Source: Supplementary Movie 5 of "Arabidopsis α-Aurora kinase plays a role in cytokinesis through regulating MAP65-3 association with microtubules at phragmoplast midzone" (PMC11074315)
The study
The authors ask whether the Arabidopsis kinase α-Aurora acts during cytokinesis, when a plant cell builds a new cell plate using the phragmoplast, a two-sided microtubule array. They focus on MAP65-3, a protein that cross-links antiparallel microtubules at the phragmoplast midzone.

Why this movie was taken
It is the control in a photobleaching (FRAP) comparison with the α-Aurora mutant aur1 aur2, which is filmed separately. The cell is from a map65-3 mutant plant expressing a functional MAP65-3-GFP from its own promoter, with α-Aurora intact, and is in cytokinesis. The single grey channel is MAP65-3-GFP; microtubules are not labelled. One region was bleached with a 488 nm laser at full power, on a laser scanning confocal with a 40x water objective. Images are 10 s apart. The printed clock (min:s) runs from -00:20 to 02:00; zero is presumably the bleach. No scale bar is visible in the frames seen.

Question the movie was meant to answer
How does MAP65-3-GFP signal in the bleached region, and in the rest of the labelled structure, behave over the two minutes after bleaching?

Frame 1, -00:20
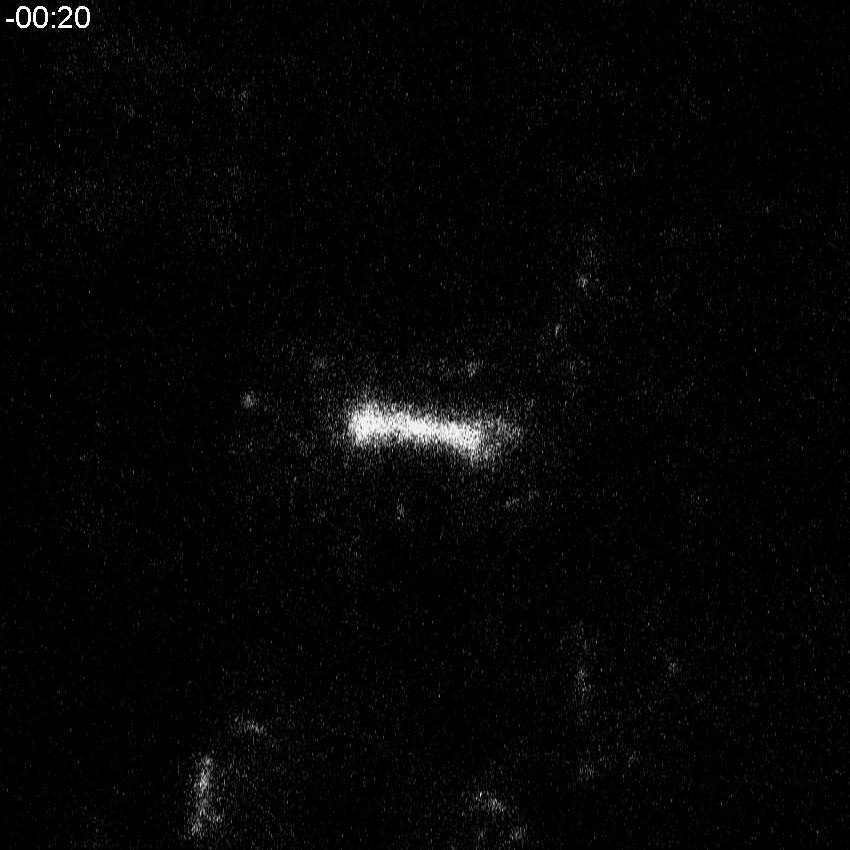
This cell is in cytokinesis, building the plate that will divide it in two. The phragmoplast that does this has two opposing sets of microtubules, whose plus ends meet or overlap at a midzone where vesicles deliver wall and membrane material. From other work, MAP65-3 binds as a dimer and bridges antiparallel microtubules there, holding the halves together. The array later disassembles at its centre and grows at its edge, so MAP65-3 must be released from old overlaps and loaded onto new ones.

Here MAP65-3-GFP is concentrated in one short, continuous band, the midzone seen edge-on; the microtubules on either side are unlabelled. The band has no dark centre and does not appear to span the cell, which suggests a fairly early, disc-like phragmoplast, though cell borders are hard to make out. One end is broader, and the other fades into a weaker fringe, perhaps sparser overlaps or part of the disc out of focus. The faint surrounding haze may include a small soluble pool.

Bleaching will destroy GFP fluorescence locally without removing the protein. Any recovery must then come from unbleached MAP65-3-GFP, arriving by exchange with the cytoplasm, movement along the midzone or new loading, and will show how firmly the cross-linker is held while α-Aurora is present.

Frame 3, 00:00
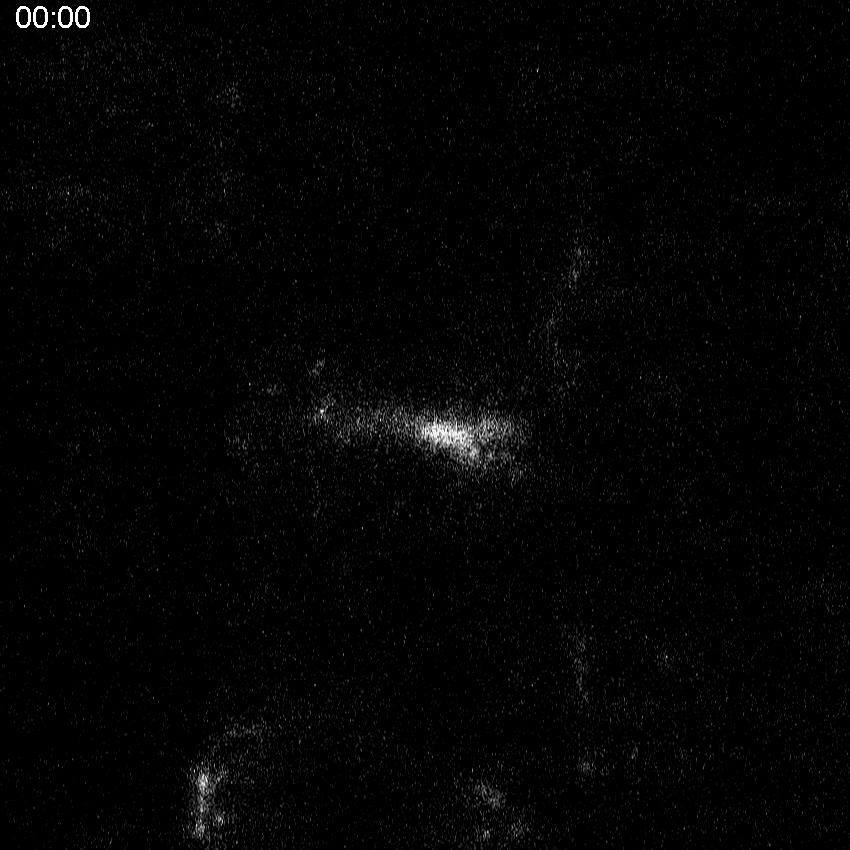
The bleach has erased most of the MAP65-3-GFP fluorescence from the broader end of the midzone, roughly half the bright band, while the phragmoplast itself is presumably intact. The band was steady ten seconds earlier and its loss is abrupt and one-sided, as expected of a laser hit rather than disassembly. The cross-linkers there are probably still bridging microtubules, now carrying dark GFP.

A faint trace still runs through the bleached half: incompletely bleached protein, out-of-focus midzone, or a little exchange already under way. This is the baseline for judging recovery.

The unbleached half is also dimmer than before, although its weak outer fringe persists. Stray laser light probably bleached some of it. Neighbouring structures look slightly altered, so a small focus shift may contribute. Rapid mixing of bleached and unbleached MAP65-3 is possible too, but one frame cannot separate these, and the boundary between the halves is still distinct.

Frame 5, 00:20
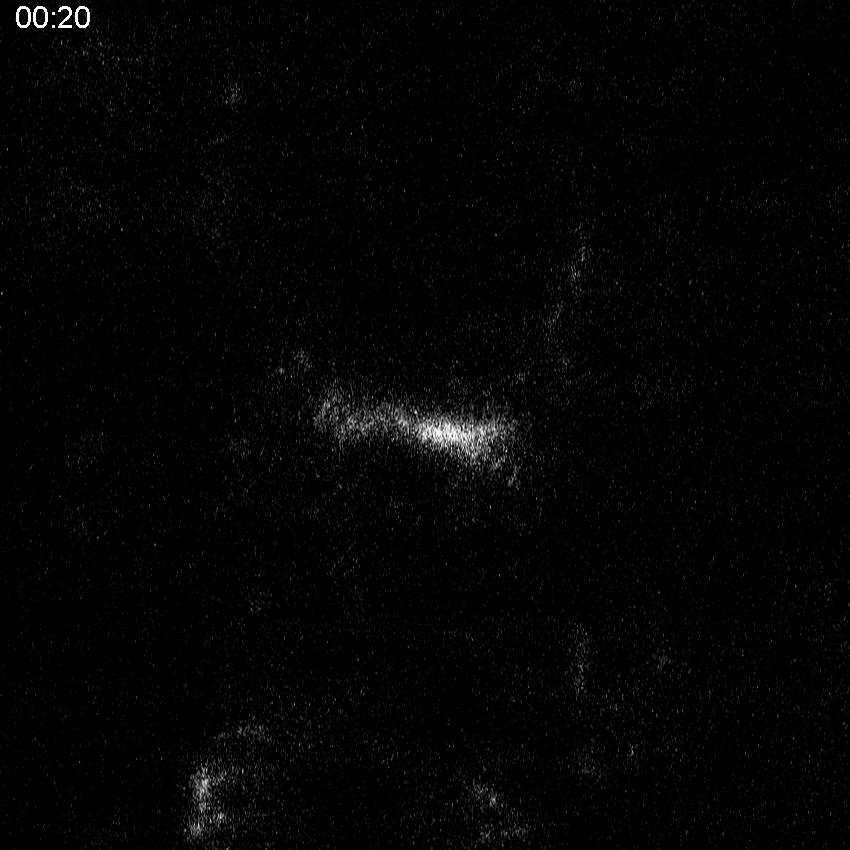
The cell appears to be restoring fluorescent MAP65-3 to the bleached half of the midzone, a first hint that the cross-linker turns over while its overlaps persist. The bleached half was little changed at 10 s, but by 20 s it has gone from about a fifth to nearly a third of its prebleach signal, as a continuous though weak band.

The signal returns along most of this length rather than only as a front creeping from the unbleached side. That favours unbleached MAP65-3-GFP binding from the cytoplasm to sites vacated by bleached molecules, although fast diffusion along the midzone could add to it.

The weak band also reaches beyond the edge of the bright prebleach midzone, into a margin that held only faint signal before. New overlaps recruiting MAP65-3 there would look like this, but so would a previously faint fringe standing out once the bright end is dark.

Caution is needed because the unbleached half also changed shape, its forked outline becoming more compact, so a tilt of the phragmoplast or a focus shift may have brought more midzone into view. The unbleached half remains clearly brighter, so exchange is far from complete.

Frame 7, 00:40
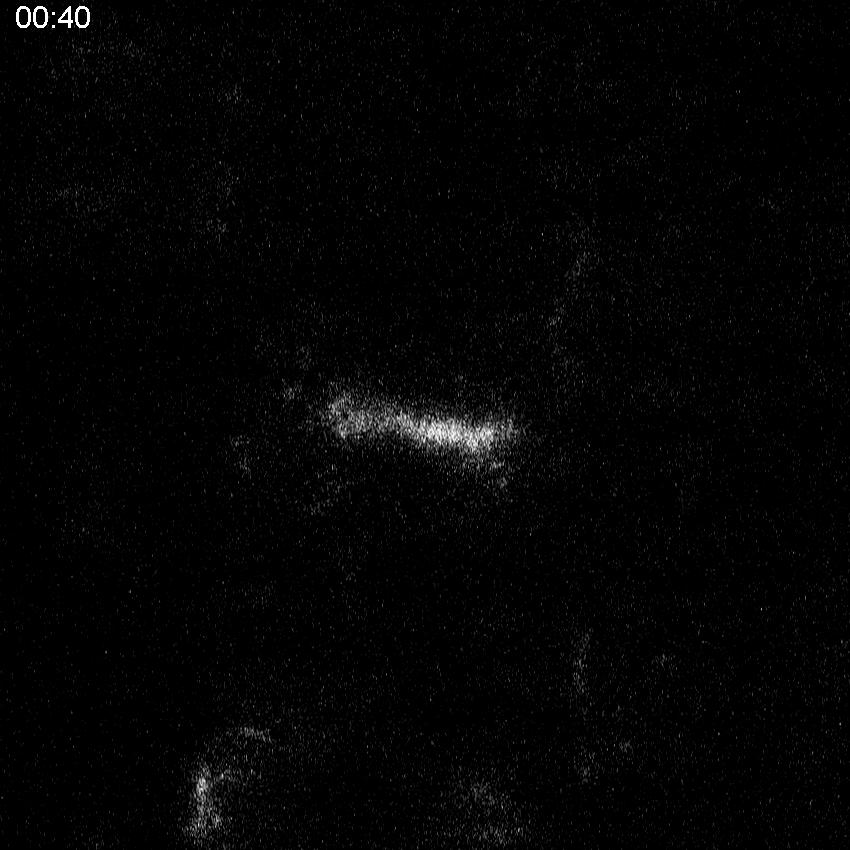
The bleached half of the midzone keeps regaining fluorescent MAP65-3, so at least part of the cross-linker population is exchanging within tens of seconds. Its original length now holds nearly two fifths of its prebleach signal, and it joins the unbleached half with a less distinct step. Because the gain persists across successive frames, the earlier hint of turnover is stronger, although small focus changes could still contribute.

Since the bleach, the original length has gained almost the same amount at every position. Diffusion along the midzone alone would tend to fill the stretch nearest the unbleached side first, so binding from the cytoplasm remains the better explanation. The brightest part of the bleached side is its far end, close to and just beyond the prebleach edge. Extra loading at the phragmoplast's growing edge is therefore possible, but that edge has not moved further out since 20 s.

The unbleached half has lost some of its concentrated peak, while its outer end has brightened slightly, so it looks more even. Mixing of bleached and fluorescent molecules could do this, as could a slight tilt. It is still the brighter half, so recovery is partial.

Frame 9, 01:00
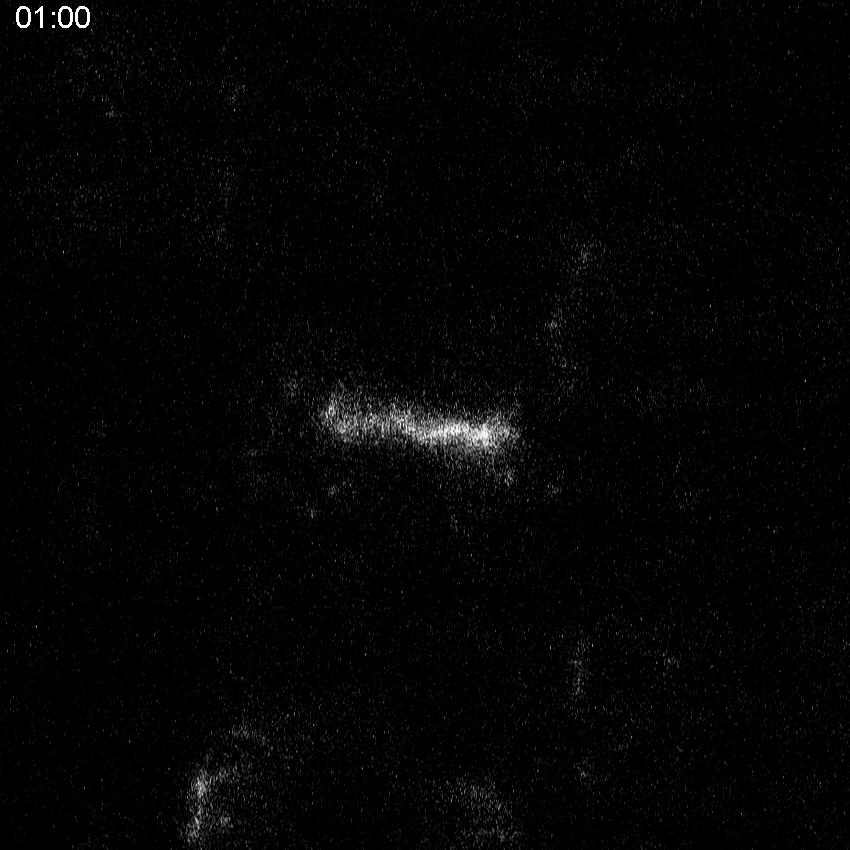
The midzone is still gaining fluorescent MAP65-3, and the gain is shifting toward the phragmoplast's margins. The original length of the bleached half rises from nearly two fifths to a little over two fifths of its prebleach signal, a smaller step than in the previous 20 s. A quickly exchanging pool may be nearly turned over, leaving molecules that release more slowly, perhaps dimers gripping both antiparallel microtubules. The supply of unbleached protein could also be limiting, since the laser dimmed much of the cell's main labelled pool.

Both outer ends brighten more. The margin beyond the old edge on the bleached side gains about a third, and the outer end of the unbleached half gains about a fifth, while that half's inner part does not. The peak of the unbleached half thus moves outward.

Both edges of the band creep outward, and no central gap opens. Loading of MAP65-3 onto new overlaps at the growing rim would produce this, alongside exchange within existing overlaps, which explains the bleached stretch itself. A slight tilt or focus change could imitate the shift in a single frame, so it needs to persist.

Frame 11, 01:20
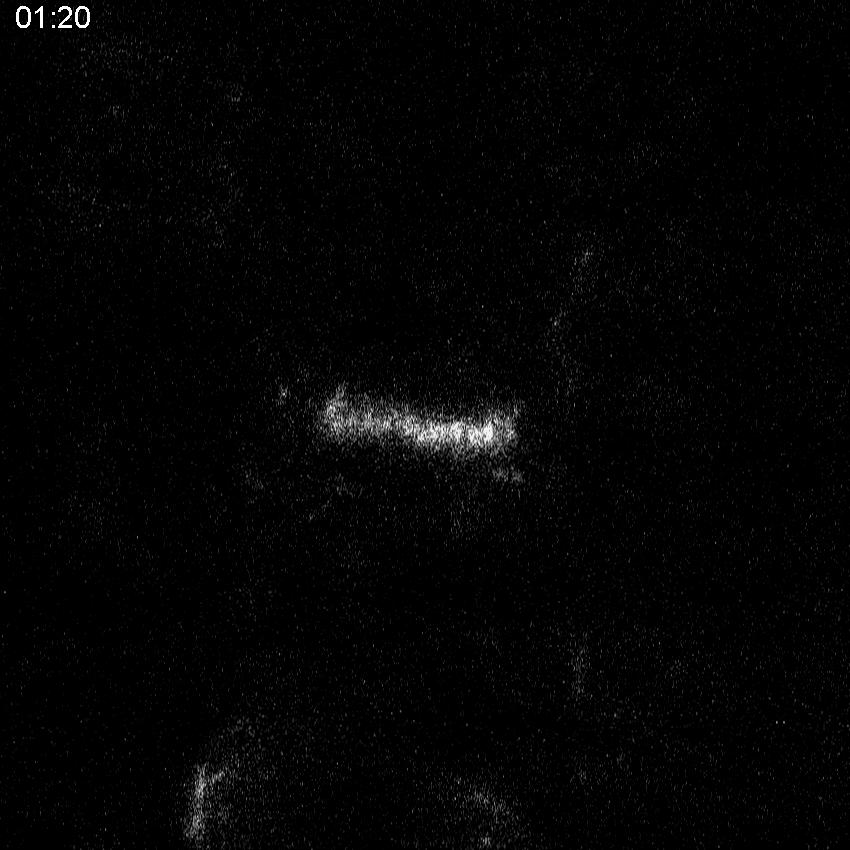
The exchange of MAP65-3 within the bleached stretch has nearly stalled, while the phragmoplast's margin goes on loading it. The original length of the bleached half stays at about 45% of its prebleach signal through these 20 s, which supports the view that a quick early exchange has given way to slow turnover. The margin just outside it gains about a fifth more and now holds more than twice what it had before the bleach.

The bleached half is still clearly dimmer than its neighbour. That lasting difference argues against fast, free sliding of MAP65-3 along the whole midzone, which should have evened out the two halves by now. Many cross-linkers probably stay bound for longer than a minute, although a shortage of unbleached protein would look similar.

The unbleached half keeps the bright outer end it acquired by 01:00, and its inner part is almost unchanged. The outward shift of its peak was therefore not a single-frame flicker.

Both ends now lie outside the bright band seen before the bleach, which suggests slow expansion of the phragmoplast, though a gradual tilt could add to it. Its centre has not opened.

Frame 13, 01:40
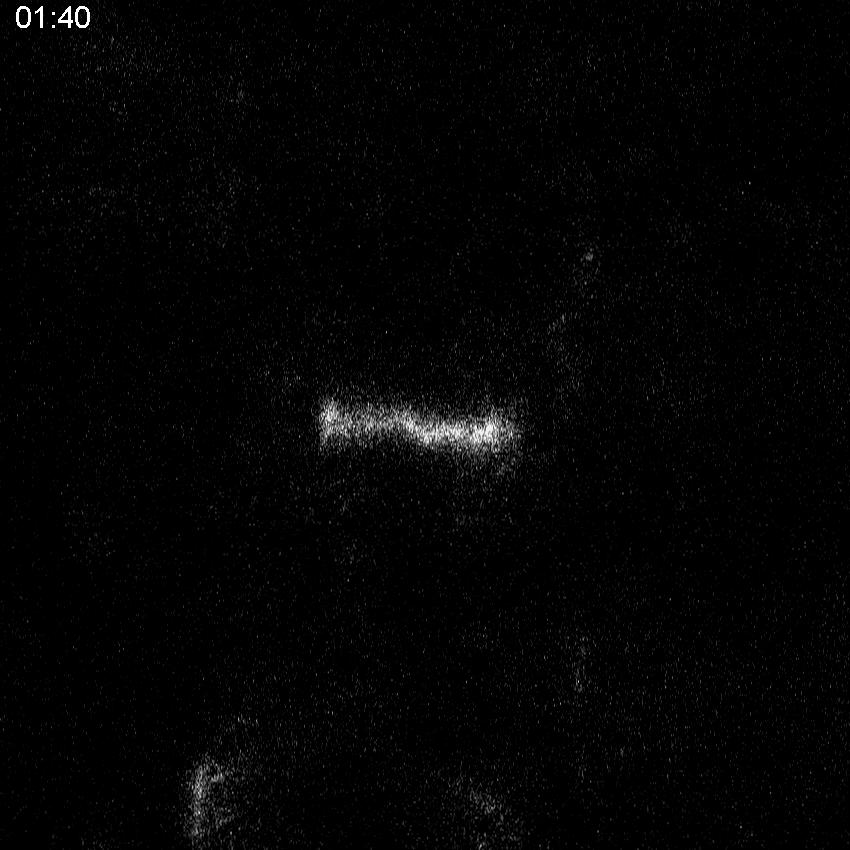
The phragmoplast's margin is still loading fluorescent MAP65-3, while the bleached midzone behind it has stopped gaining measurably. Since 01:20 the end beyond the old bright edge has brightened by about a third, already rising at 01:30, and its peak has moved further outward. The original length of the bleached half stays near 45% of its prebleach signal, and the step to the unbleached half is no shallower. Exchange in the older overlaps therefore remains near a plateau.

The gain lies farthest from the unbleached half, which favours delivery from the cytoplasm over spread along the midzone. It also lies where little MAP65-3-GFP was seen before the bleach, now at over three times that level, so refilling of vacated sites does not readily explain it. From other work, phragmoplast microtubules polymerise at the periphery as the array expands (PMC9643714), and new overlaps there would bind fresh cross-linker. The microtubules are unlabelled, so this remains an inference.

The unbleached half keeps its bright outer end, and its inner part weakens slightly. A slow tilt could contribute to the change, but the advance of the bleached-side end over successive frames makes a one-off focus jump less likely.

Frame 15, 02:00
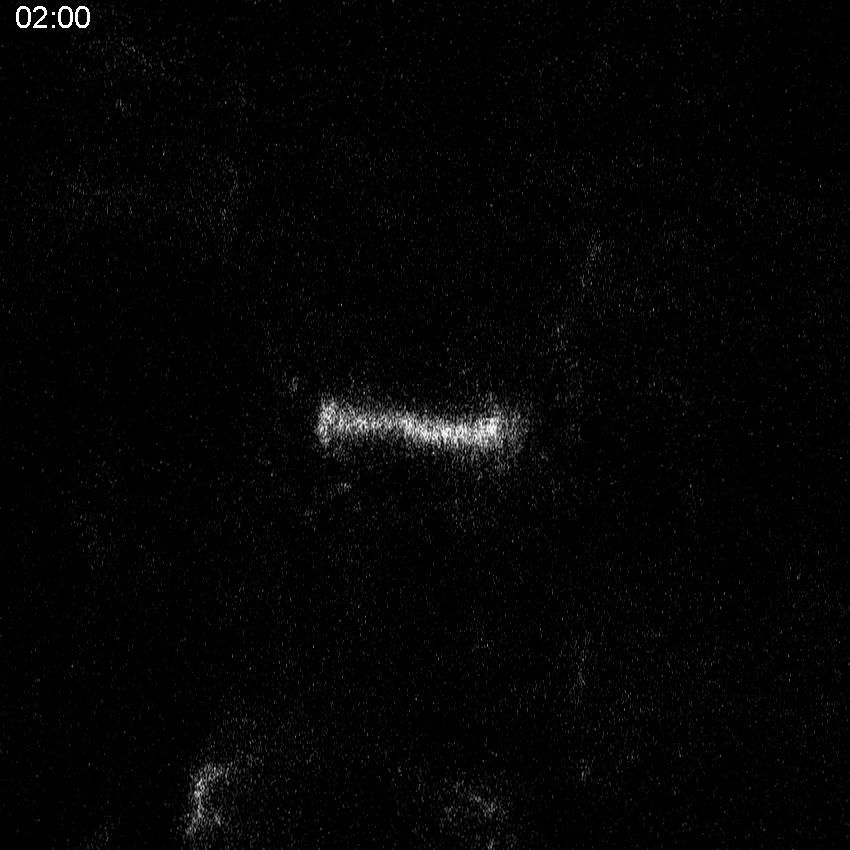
The phragmoplast keeps the MAP65-3 it has loaded at both margins, so the rise at the bleached-side end was not a flicker. That end stays bright and broad across the midzone through 02:00, and creeps only slightly further out during these 20 s. It lies beyond the prebleach bright edge and holds nearly four times the signal this margin had then. Incoming MAP65-3 is therefore probably binding new overlaps at an expanding rim, not just refilling its original sites, although a slow tilt or focus drift cannot be excluded.

Within its original length, the bleached half remains near 45% of its prebleach signal, having regained about a third of what the laser removed. Most of that came in the first minute. This fits one pool that exchanges within tens of seconds and another held longer, although the loss of fluorescent protein to bleaching would also cap recovery.

The unbleached half remains brighter, with its peak near its outer end. The whole band is about a fifth longer than before the bleach, and no central gap opens, so cross-linker exchange and modest phragmoplast growth appear to proceed together. Whether α-Aurora speeds the release can only be judged against the mutant, using corrected intensities.

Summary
This dividing cell holds a short, probably early phragmoplast, whose two microtubule sets face each other across a midzone enriched in MAP65-3. At -00:20 MAP65-3-GFP forms one continuous band. By 00:00 the laser has cut the broader half to about a fifth of its signal, leaving protein that is presumably still bound but no longer fluorescent. A weak band returns along this half by 00:20 and reaches about 44% of prebleach by 01:00. It then stays near 45% to 02:00. So part of the MAP65-3 exchanges within tens of seconds, and the rest is replaced slowly or lacks a fluorescent supply.

Meanwhile the margin just outside the bleached half, faint before the bleach, brightens through the movie to nearly four times its prebleach level by 02:00. The opposite outer end also brightens, most clearly at 01:00. Both ends move outward, the bleached-side end more, and the band becomes about a fifth longer. Continued change at both ends fits expansion with MAP65-3 loading at the rim better than one focus jump, though slow tilt or focus drift could contribute. The centre never opens.

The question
The movie answers much of it for one cell. Within its original length the bleached half regains about a third of the lost signal in two minutes, with roughly half of that gain in the first 30 to 40 s: compare 00:00, 00:20, 01:00 and 02:00. The gain is similar along this length at first, and the whole band's signal rises by about 40% after the bleach. The inner part of the unbleached half loses about a fifth of its post-bleach signal, far less than the rest of the band gains. Transfer from one visible half to the other therefore cannot supply most of the recovery. Binding from the cytoplasm is likelier, although parts of the disc outside the optical section could also contribute. In the companion aur1 aur2 movie, one bleached stretch regains only about 15% of its lost signal by two minutes. That agrees in direction with slower turnover without α-Aurora, but it is one cell per genotype without full correction, so rates and mobile fractions need more cells.

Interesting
First, the strongest gain lies beyond the prebleach edge (01:40, 02:00), so averaging it into the bleached region would overstate turnover of old overlaps. Confidence is moderate to high for the pattern and moderate for new loading as its cause. Bleaching margin and centre separately, with labelled microtubules and z-stacks, would test this.

Second, signal shifts from the inner part of the unbleached half toward its outer end, while a labelled structure in a neighbouring cell keeps its brightness. By 02:00 both ends are also broader across the midzone than the middle. This could be an early step from disc to ring, with MAP65-3 released centrally and loaded at the rim; mixing with bleached protein or a tilt could also lower the inner signal. Confidence is low for the cause. Longer imaging with microtubule and cell-plate markers would show whether the centre later clears.

Third, the unbleached half dims by up to a tenth at the bleach, and the haze beside the midzone falls by roughly half. Some of that haze is out-of-focus midzone, but a bleached soluble pool would look the same and would limit recovery. Confidence is high for the dimming and low for the pool. Repeating the bleach in fixed cells would measure stray bleaching, and bleaching only cytoplasm in live cells would test the pool.

